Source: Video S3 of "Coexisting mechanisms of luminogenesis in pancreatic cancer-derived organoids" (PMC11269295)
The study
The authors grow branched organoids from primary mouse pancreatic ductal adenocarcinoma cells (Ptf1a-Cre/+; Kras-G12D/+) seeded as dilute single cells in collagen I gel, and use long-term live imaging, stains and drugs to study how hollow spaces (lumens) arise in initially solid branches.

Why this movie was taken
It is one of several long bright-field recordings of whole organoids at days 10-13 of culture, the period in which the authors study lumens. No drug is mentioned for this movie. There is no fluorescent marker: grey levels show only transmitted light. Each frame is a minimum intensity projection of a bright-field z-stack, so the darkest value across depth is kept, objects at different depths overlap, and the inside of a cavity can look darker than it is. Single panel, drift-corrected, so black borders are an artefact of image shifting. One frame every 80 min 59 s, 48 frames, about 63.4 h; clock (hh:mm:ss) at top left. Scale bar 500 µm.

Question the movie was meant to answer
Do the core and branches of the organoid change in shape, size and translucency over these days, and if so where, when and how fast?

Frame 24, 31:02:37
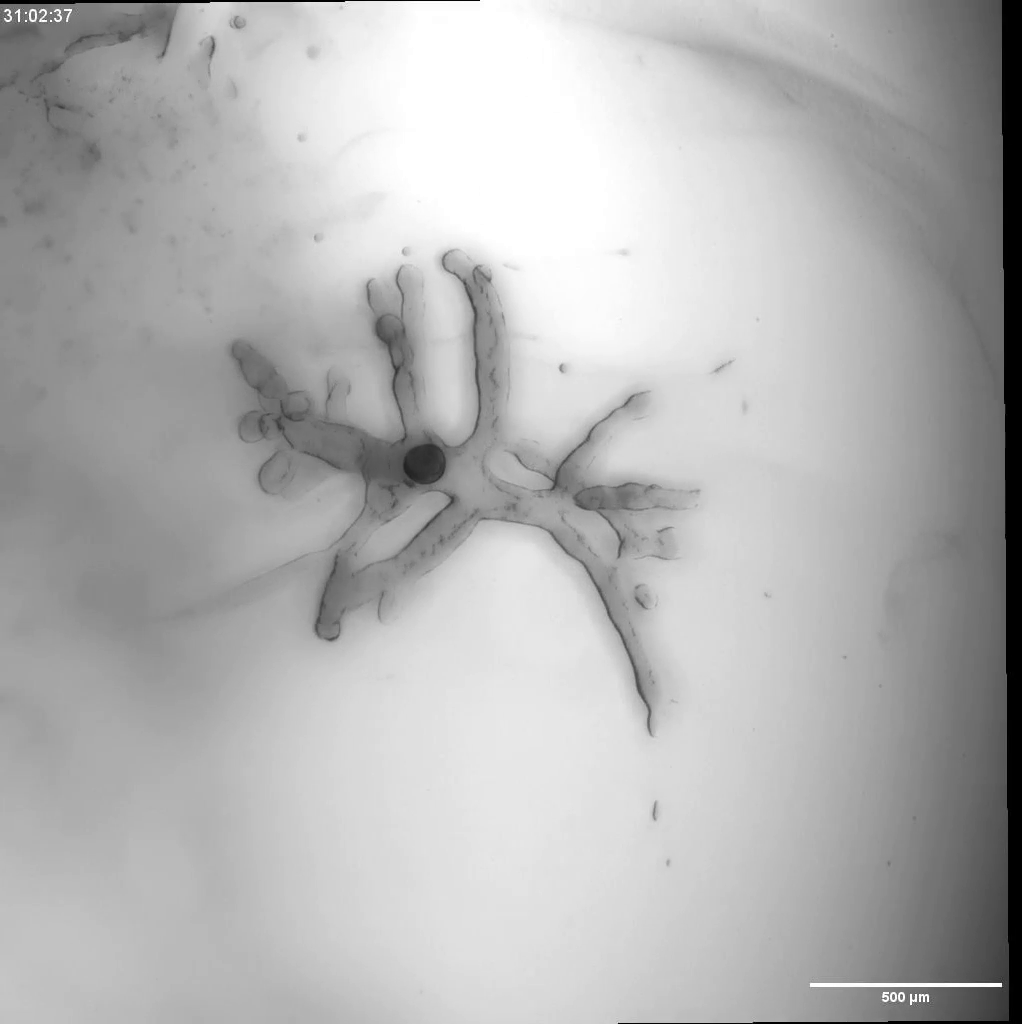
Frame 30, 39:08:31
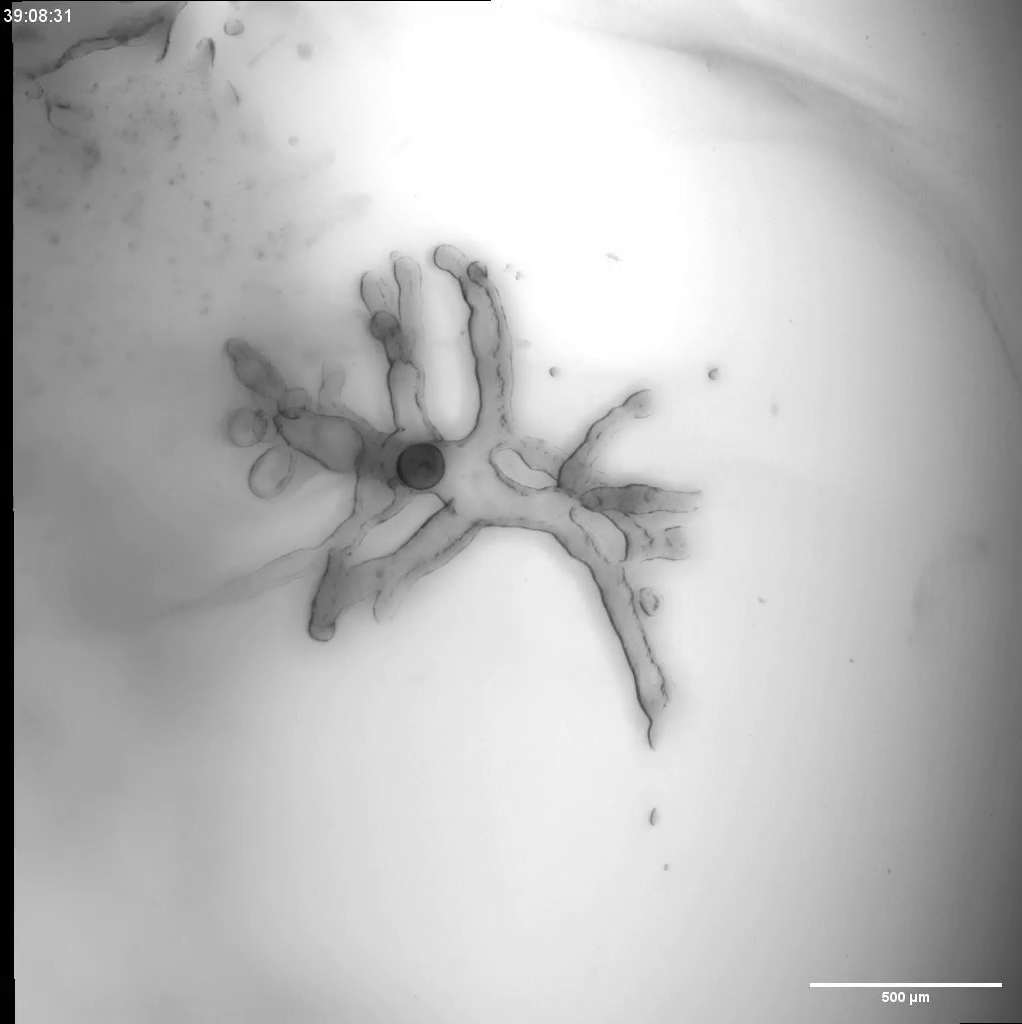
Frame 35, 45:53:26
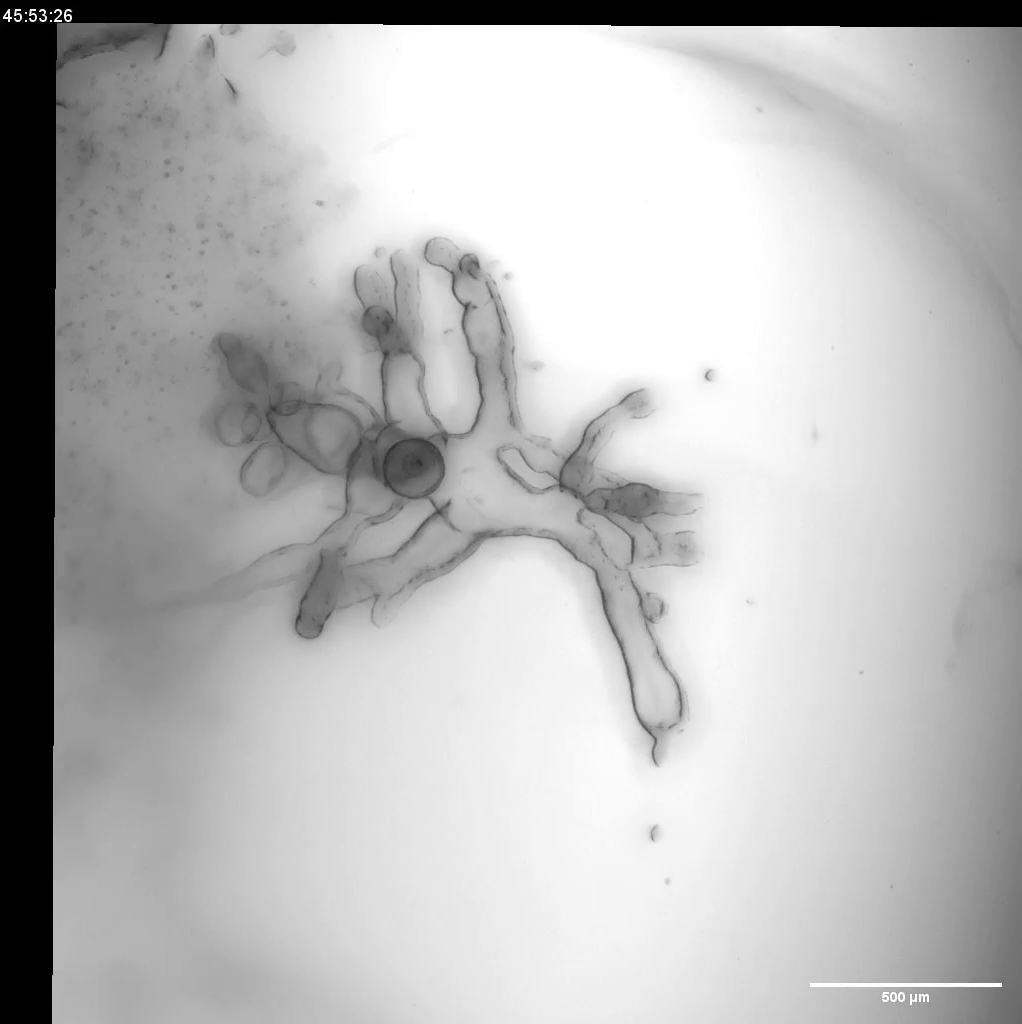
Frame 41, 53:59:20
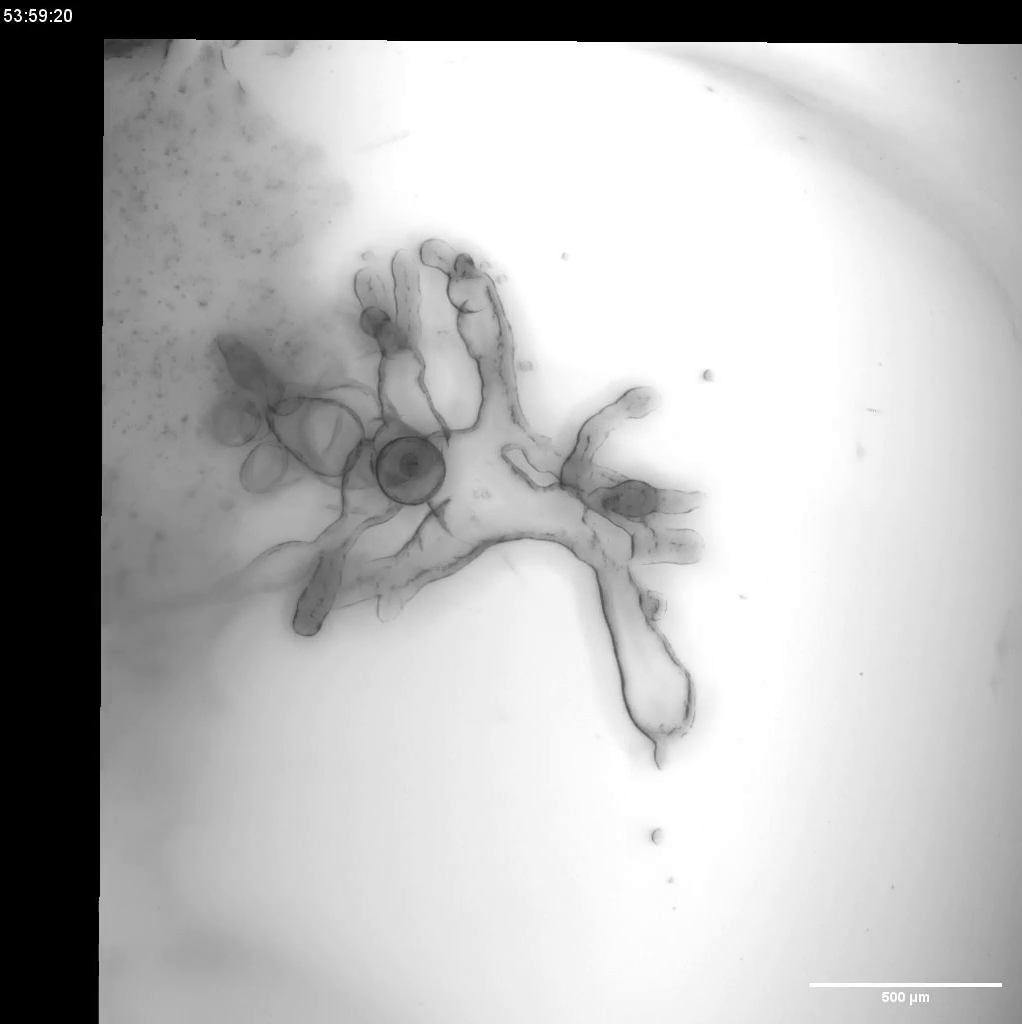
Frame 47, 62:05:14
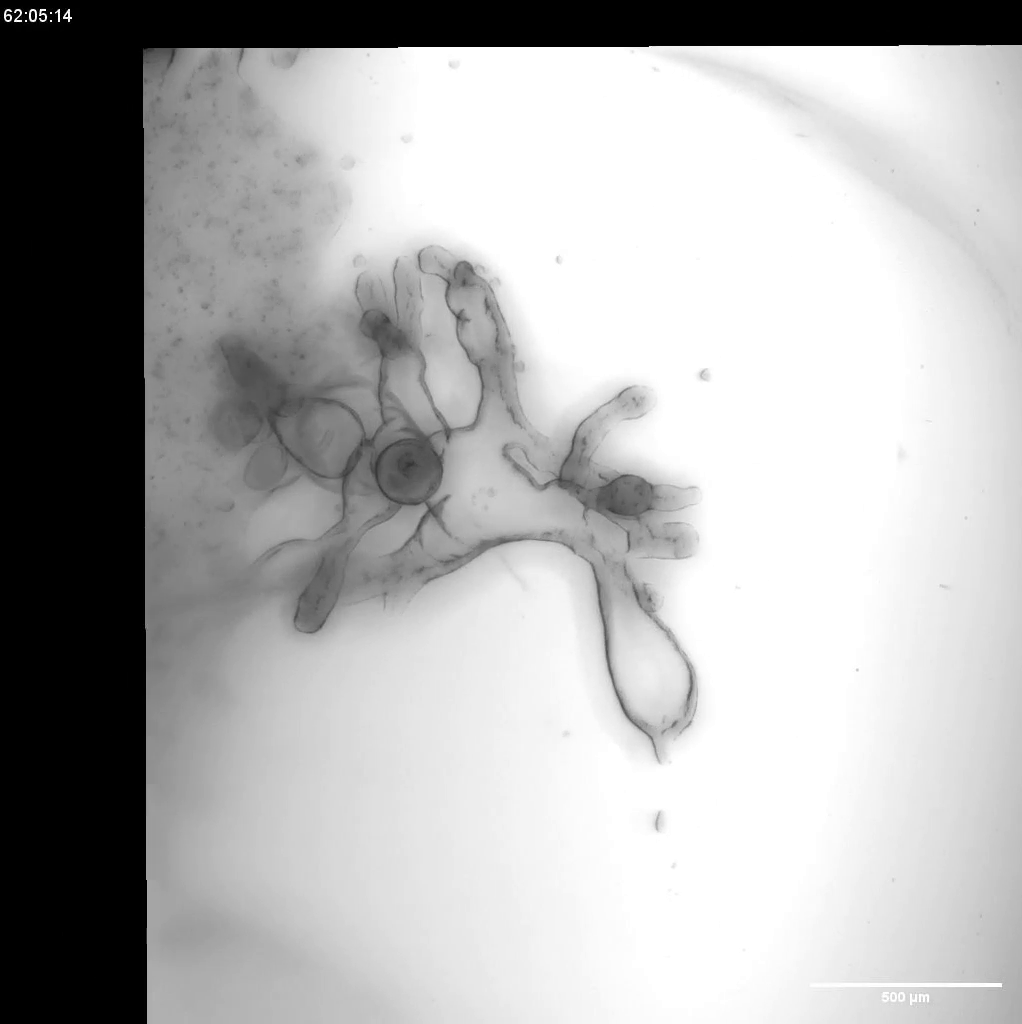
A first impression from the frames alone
The thinnest strand, which retracted most, becomes the largest cavity, and its filling probably speeds up. Seen: the longest strand starts thin, retracts about 150 µm and blunts by 31 h. It then becomes a smooth bulb (notes: about 65-70 µm at 39 h, 120 at 46 h, 165-175 at 54 h, 205-215 at 62 h), while thicker trunks level off or narrow inside. Inference: diameter growth slows, but treating the bulb as a sphere with these widths, volume gain rises from about 0.11 to 0.20 to 0.28 million µm³ per hour over the three intervals. Filling per wall area falls. So note 9's 'more slowly' holds for width, not for fluid. Retraction may leave a short, thin, compliant wall or a locally loosened gel that yields first, or fluid from other cavities may be routed here.

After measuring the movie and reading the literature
Longest branch balloons, but filling steadies rather than accelerates
In this one organoid the end of the longest branch swells from about 57 to 205 µm wide into a pear-shaped bulb, but its estimated filling rate rises only early and then levels off, its apparent earlier retraction is largely shared with nearby gel debris, and the source paper already shows this movie as its example of lumen "blowup".

The decisive tests, true 3D volume, pressure, gel stiffness and comparison across many branches, could not be run. What follows is one bulb in one organoid.

The end of the longest branch does balloon. Tracing both walls in 22 frames (27-48), I find its width rising from 57 to 205 µm and its projected area from about 10,800 to 53,500 µm². Width growth slows.

The headline inference is not supported. The bulb is a pear opening into the trunk. Treating sections as round, volume gain is about 0.22, 0.30 and 0.27 million µm³ per hour over the reader's three intervals. A sphere with the measured width gives 0.12, 0.21 and 0.18. So filling speeds up early; the second rise is not seen. Whether the rate truly falls is uncertain: over frames 30-48 a straight line fits as well, and a decline shows only from frame 34. Per wall area, filling first rises (2.3 to 3.4 µm/h) and then falls (to 1.8).

The causal story is weak. The tip moves about 160 µm in 31 h, but far debris moves as much, leaving their distance at 320 to 326 µm. Most of 77 tracked landmarks, many on the organoid itself, move inwards. Against this, a nearer fragment moved less, and uniform shrinkage predicts only about half the tip's motion, so some local withdrawal may be real. Early thinness is partly optical: one wall is sharp before frame 24. The bulb is not the largest cavity; the central one covers about 83,000 µm² at the end. By eye, other displaced or thin branches did not balloon.

One trunk section levels off near 138 µm while the bulb grows. The neck widens and the central cavity does not shrink, so net drainage into the bulb is not seen. Local yielding under shared pressure is possible but untested.

The source paper reports the phenomenon. This is its "Lumen blowup" video; Figure 2B shows this organoid, Figure 2C'' plots areas of eight blowup lumens, Figure S1A widths and lengths. Its Methods describe retracting branches that round into end buds and widen; the 2022 paper describes whole-organoid collagen contraction. I found no volume or choice-of-branch analysis there. None of five other movies shows a comparable bulb, and none is a blowup case, so repetition is untested.

Verdict: real swelling, already reported; continuing acceleration and the retraction explanation are not supported.

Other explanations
1. Retraction and thinness leave a compliant wall or loosened gel that yields first (first reader). For: the longest branch swells most among distal branches, and some local withdrawal is not excluded (tip-fragment 115 to 188 µm). Against: displacement largely shared with far debris; right-side branches also moved inwards without ballooning and a thin upper-right branch stayed modest (by eye, not counted); the central cavity is larger. n=1, no correlation possible. About 10-15%.
2. Fluid routed from other cavities. For: neck looks open and widens; the paper reports transfer along branches (Video S4). Against: the central cavity is larger at frame 48 than 36 and one trunk section levels off without collapsing, so net drainage is not seen. Not excluded: transfer that the source cavity replaces. About 15-20% as an important contributor.
3. Focus or projection artefact. For: one wall blurred before frame 24, background saturates late. Against: both walls sharp and separating steadily over 22 frames. Under 5% for the swelling; likely for the early impression of a thin strand.
4. Drift or gel motion. Explains much of the "retraction", not the widening. Non-uniform debris motion speaks against pure drift.
5. Tissue growth rather than fluid. Bright field cannot separate wall growth from stretch; about 10% as main driver.

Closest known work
Nearest, PMC11269295 (source, opened): same organoid, blowup reported, area, width and length plotted. Left as new: only a volume estimate, rate per wall area, and comparison with one trunk section.
PMC9445099 (opened, passages): same organoid system; in thickening the whole organoid contracts the collagen, tips retract and round into end buds, microlumens then fuse. Accounts for retraction and blunting; no blowup volume analysis seen.
PMC12366776 (opened, passages): PDAC organoids in collagen droplets contract the gel and tips round. No bulb filling seen.
PMC12238380 (opened, passages): pancreatic spheres and MDCK cysts; luminal pressure drives fusion. Spheres, not unequal swelling along a branched tube.
PMC8445475 (abstract opening only): theory of pressurised lumens exchanging fluid and coarsening.
PMC12807866 (abstract only): pressure and proliferation set lumen shape in pancreatic organoids.
PMC8548275 (abstract opening only): two-balloon-like instability in worm germ cells; a lead only.

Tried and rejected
Wall tracing in frames 24-26 (right wall too faint; dropped). Tip detection in frames 15 and 17 caught the image edge (ignored). Trunk section at frames 24-26 caught another edge (ignored). Sphere model (bulb is a pear; with inscribed circles it also shows no late rise). Other movies as replicates (none shows a blowup). Central cavity outlined by hand in 2 frames only, so no rate claimed. Uniform shrinkage as full account of tip motion (predicts only about half of it).

